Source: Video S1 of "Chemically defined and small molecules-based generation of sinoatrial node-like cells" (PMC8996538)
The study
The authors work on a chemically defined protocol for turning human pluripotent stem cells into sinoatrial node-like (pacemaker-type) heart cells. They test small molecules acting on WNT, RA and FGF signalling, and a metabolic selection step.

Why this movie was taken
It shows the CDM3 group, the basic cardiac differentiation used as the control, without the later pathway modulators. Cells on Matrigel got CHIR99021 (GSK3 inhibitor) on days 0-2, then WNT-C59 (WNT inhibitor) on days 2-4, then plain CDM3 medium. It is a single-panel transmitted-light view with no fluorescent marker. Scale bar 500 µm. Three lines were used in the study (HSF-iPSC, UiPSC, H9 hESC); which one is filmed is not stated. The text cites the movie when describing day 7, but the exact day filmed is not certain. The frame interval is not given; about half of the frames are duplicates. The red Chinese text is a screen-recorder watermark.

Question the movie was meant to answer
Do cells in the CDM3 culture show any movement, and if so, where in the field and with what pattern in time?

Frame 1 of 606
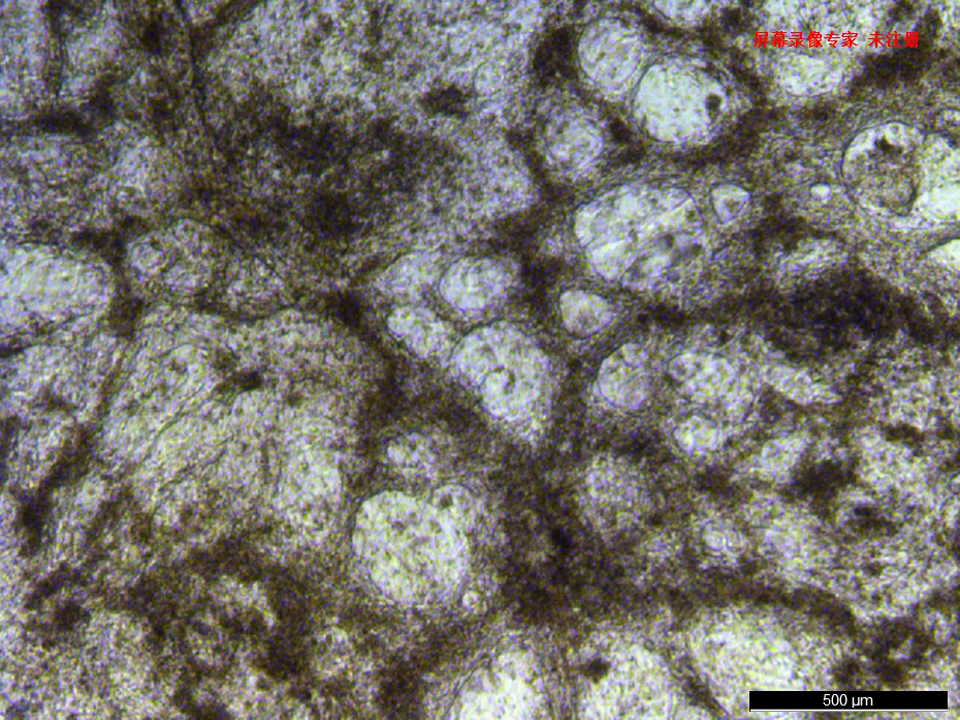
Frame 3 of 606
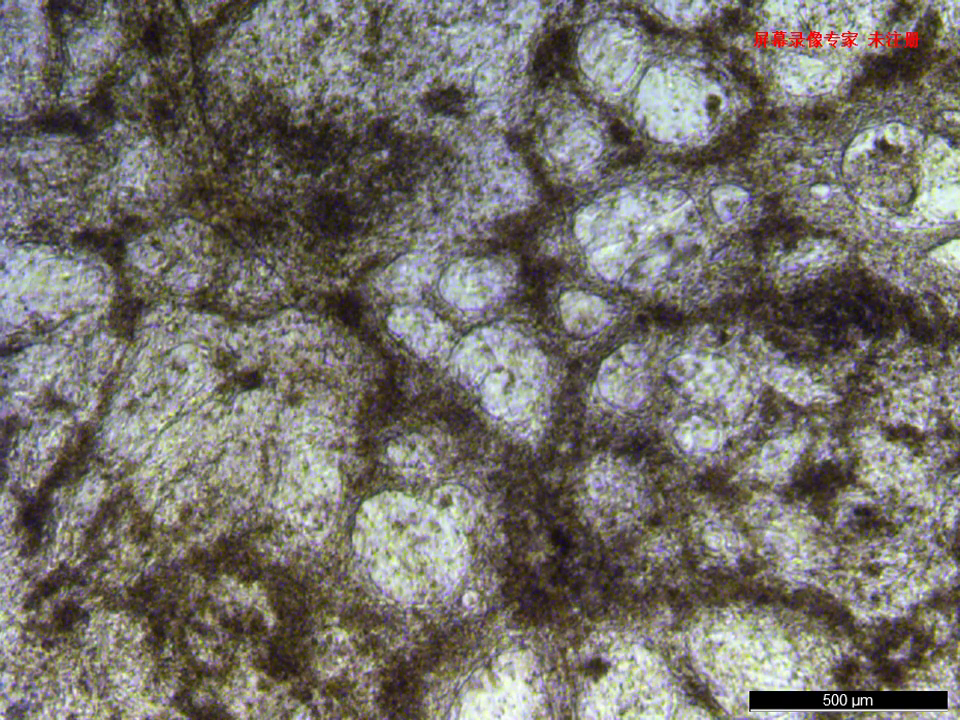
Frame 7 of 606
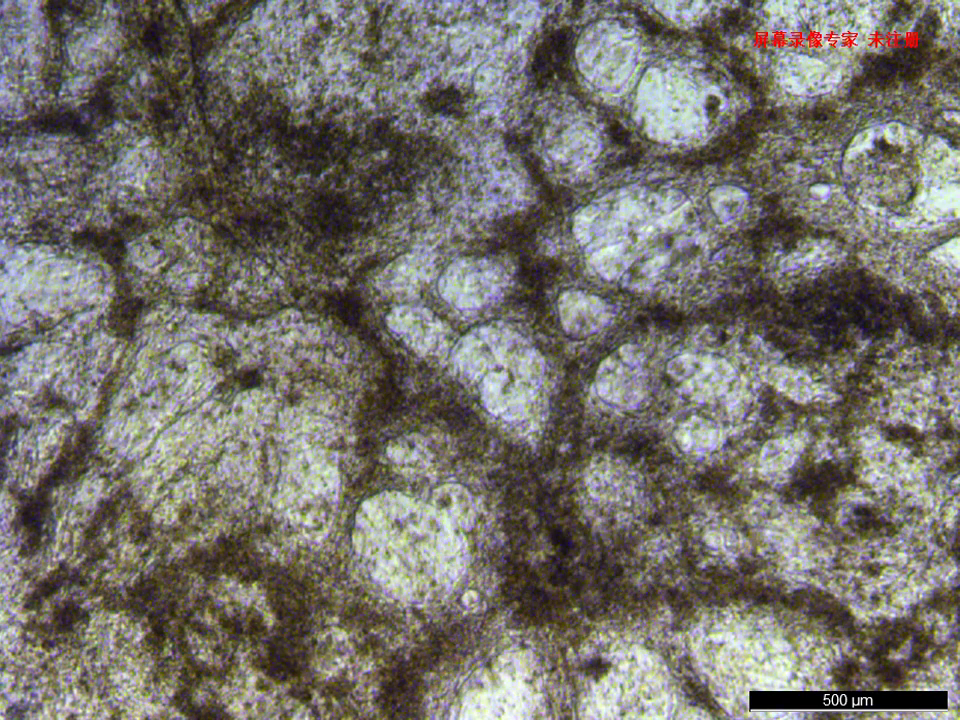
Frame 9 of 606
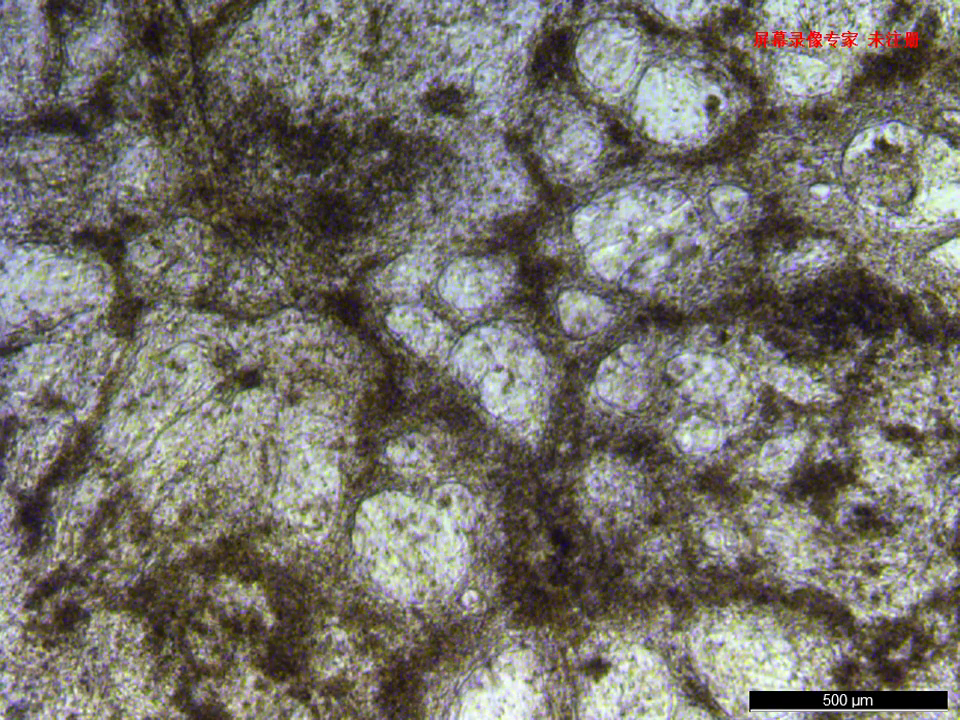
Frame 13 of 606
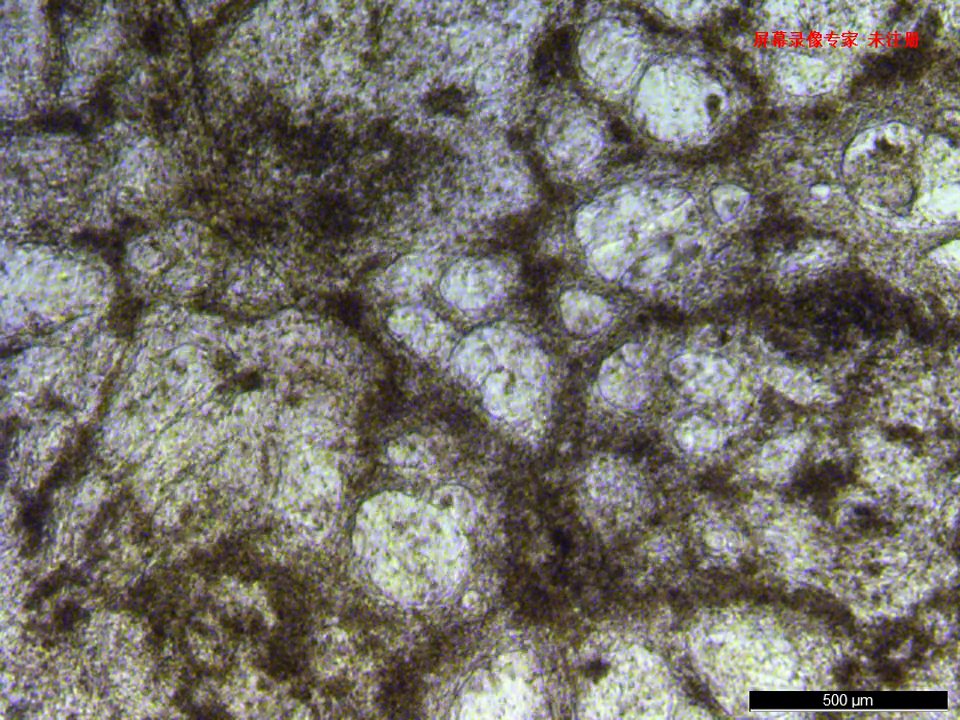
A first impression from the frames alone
A dark clump travels about 400 µm across beating tissue, gaining speed early and not stopping at the ridge. The frames show the clump leaving the oval, merging optically with the ridge around frames 215-320, reappearing over the neighbouring rounded area by about frames 427-535, and then moving beyond it. The kymograph track is nearly flat for the first 60 or so frames and then steepens, so transport is not uniform. The notes' distances give about 0.5 µm per frame early and about 0.7-1.1 µm per frame later. It also swings about 5 µm with each beat. At about 8 µm per beat this is too fast for crawling. Inference: loosely held shed cells or debris came free and were carried by medium flow, or were ratcheted along by the beating surface. The ratchet idea is the less ordinary one: cyclic tissue motion with unequal grip on pull and release could move cargo in one direction.

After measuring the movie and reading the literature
Loose debris clump drifts over beating heart cells
A loose clump of cells or debris drifts about 0.4 mm over a sheet of beating heart cells, most likely carried by slow currents in the medium, because the four other specks tracked in the same view drift the same way; the beating jogs its motion.

What is seen. A three-armed dark clump about 100 µm across moves 418 µm down the field in 604 file frames, about 8 µm per beat over about 51 beats. The tissue pattern stays registered within about 0.3 px. It crosses the dense ridge at 0.8 µm per frame, slows to about 0.5, then reaches about 1.15, so the first reader's early gain in speed is only part of the course. Its outline changes as a turning body would.

What is not tested. Nothing here stops the beat, places beads at known heights or measures focus. The cause is therefore inferred.

Why I favour a current. All 5 of 5 moving objects linked in this movie, the clump and 4 others, go the same way. One lies over weakly beating tissue and three are faster than the clump. Loose particles also stream in the other two movies: about 13 objects with a downward component in S2 and 6 with an upward one in S3. The tissue under the path strokes mainly sideways, while the clump advances across that stroke, and its speed does not clearly follow swing size.

What speaks against a plain current. The clump's advance is locked to beat phase: marginally in the first third, clearly in the last, where 77% (by-beat range 70-86%) falls in 33% of the time and 18 of 18 beats have a pulse larger than the rest; shuffled phases reach 45% at the 97.5% limit. The tracking does not create this. Speed outside the pulse falls as total speed rises, and the late swing exceeds that of the tissue below. The bottom particle is beat-modulated too, but steps backward in the clump's pulse phase. One of three faint specks also swings with the beat at about 3 standard errors. The beat thus moves free particles; whether it gives them net transport is open. Drift plus a to-and-fro swing is the simplest reading, and pumping by the whole sheet is not excluded.

The paper uses the movie as proof of beating. All six main figures and Fig. S1 were viewed and show no motion. The nearest work opened is an undulating boundary that carries floaters. What is left as new is one beat-locked clump over heart cells. Debris drifting in culture medium is ordinary, so interest is low.

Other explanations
Beat-driven transport (ratchet on the surface or pumping of the medium by the sheet), about 15%. For: clump advance is beat-locked (18 of 18 late beats have pulse larger than the rest) with little mean backward motion in any bin; late swing larger than tissue; the bottom particle is beat-modulated too. Against: 4 of 4 other objects drift the same way, three of them faster; one lies over weakly beating ground and steps backward in the clump's pulse phase; net motion is across the main stroke; speed does not follow swing size. Pumping of the whole medium is untested.
Crawling cell or cluster, under 2%. Against: about 8 µm per beat and a rigid-looking change of outline.
Clump inside or attached to tissue, under 2%. Against: 418 µm passage with the tissue pattern beneath unchanged.
Artefact (stage drift, splicing, display), under 1%. Against: tissue stays registered within about 0.3 px and the beat rhythm is continuous.

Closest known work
Nearest paper opened: PMC10676362 (passages read). An undulating boundary pumps a thin viscous liquid and carries floaters; tracers oscillate with the actuator yet gain net displacement each period. Same: particle transport with an oscillation each cycle. Differs: engineered travelling wave with a known drive, no cells. Left as new: only a single-clump, beat-locked advance over a cardiomyocyte sheet, cause untested.
PMC3984432 (passages read): video motion analysis of iPSC cardiomyocytes; the passages found measure the beat and do not discuss drifting debris.
PMC10214846 (passages read): flows in Petri dishes driven mainly by hydrostatic pressure differences; no beating tissue.
PMC5510807 (abstract only): microbeads as tracers of flow driven by nasal cilia; cilia, not cardiomyocytes.
PMC8996538 is the source.
Nine searches found no paper on beating cardiomyocyte sheets carrying loose cargo; the search covers titles and abstracts only, so this is weak evidence of absence.

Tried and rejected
Stage or image drift: tissue stays registered. Pulses as a tracking artefact: an injected constant-drift blob has a nearly flat profile. Circular-shift null of a check: dropped as unfair, replaced by within-beat shuffle and by-beat resampling. Speed set by swing size: weak or no correlation. Local tissue motion as full source of the late y swing: too small. Steady motion of the faint specks as a contrast to the clump: not supported, tracks too noisy and one shows a swing. Pulsing in S2 particles: not seen, but too noisy to exclude. The bottom-particle phase profile failed in a check (missing values) and was redone; its track is lost after about frame 479 and is clipped by the image edge near the end.

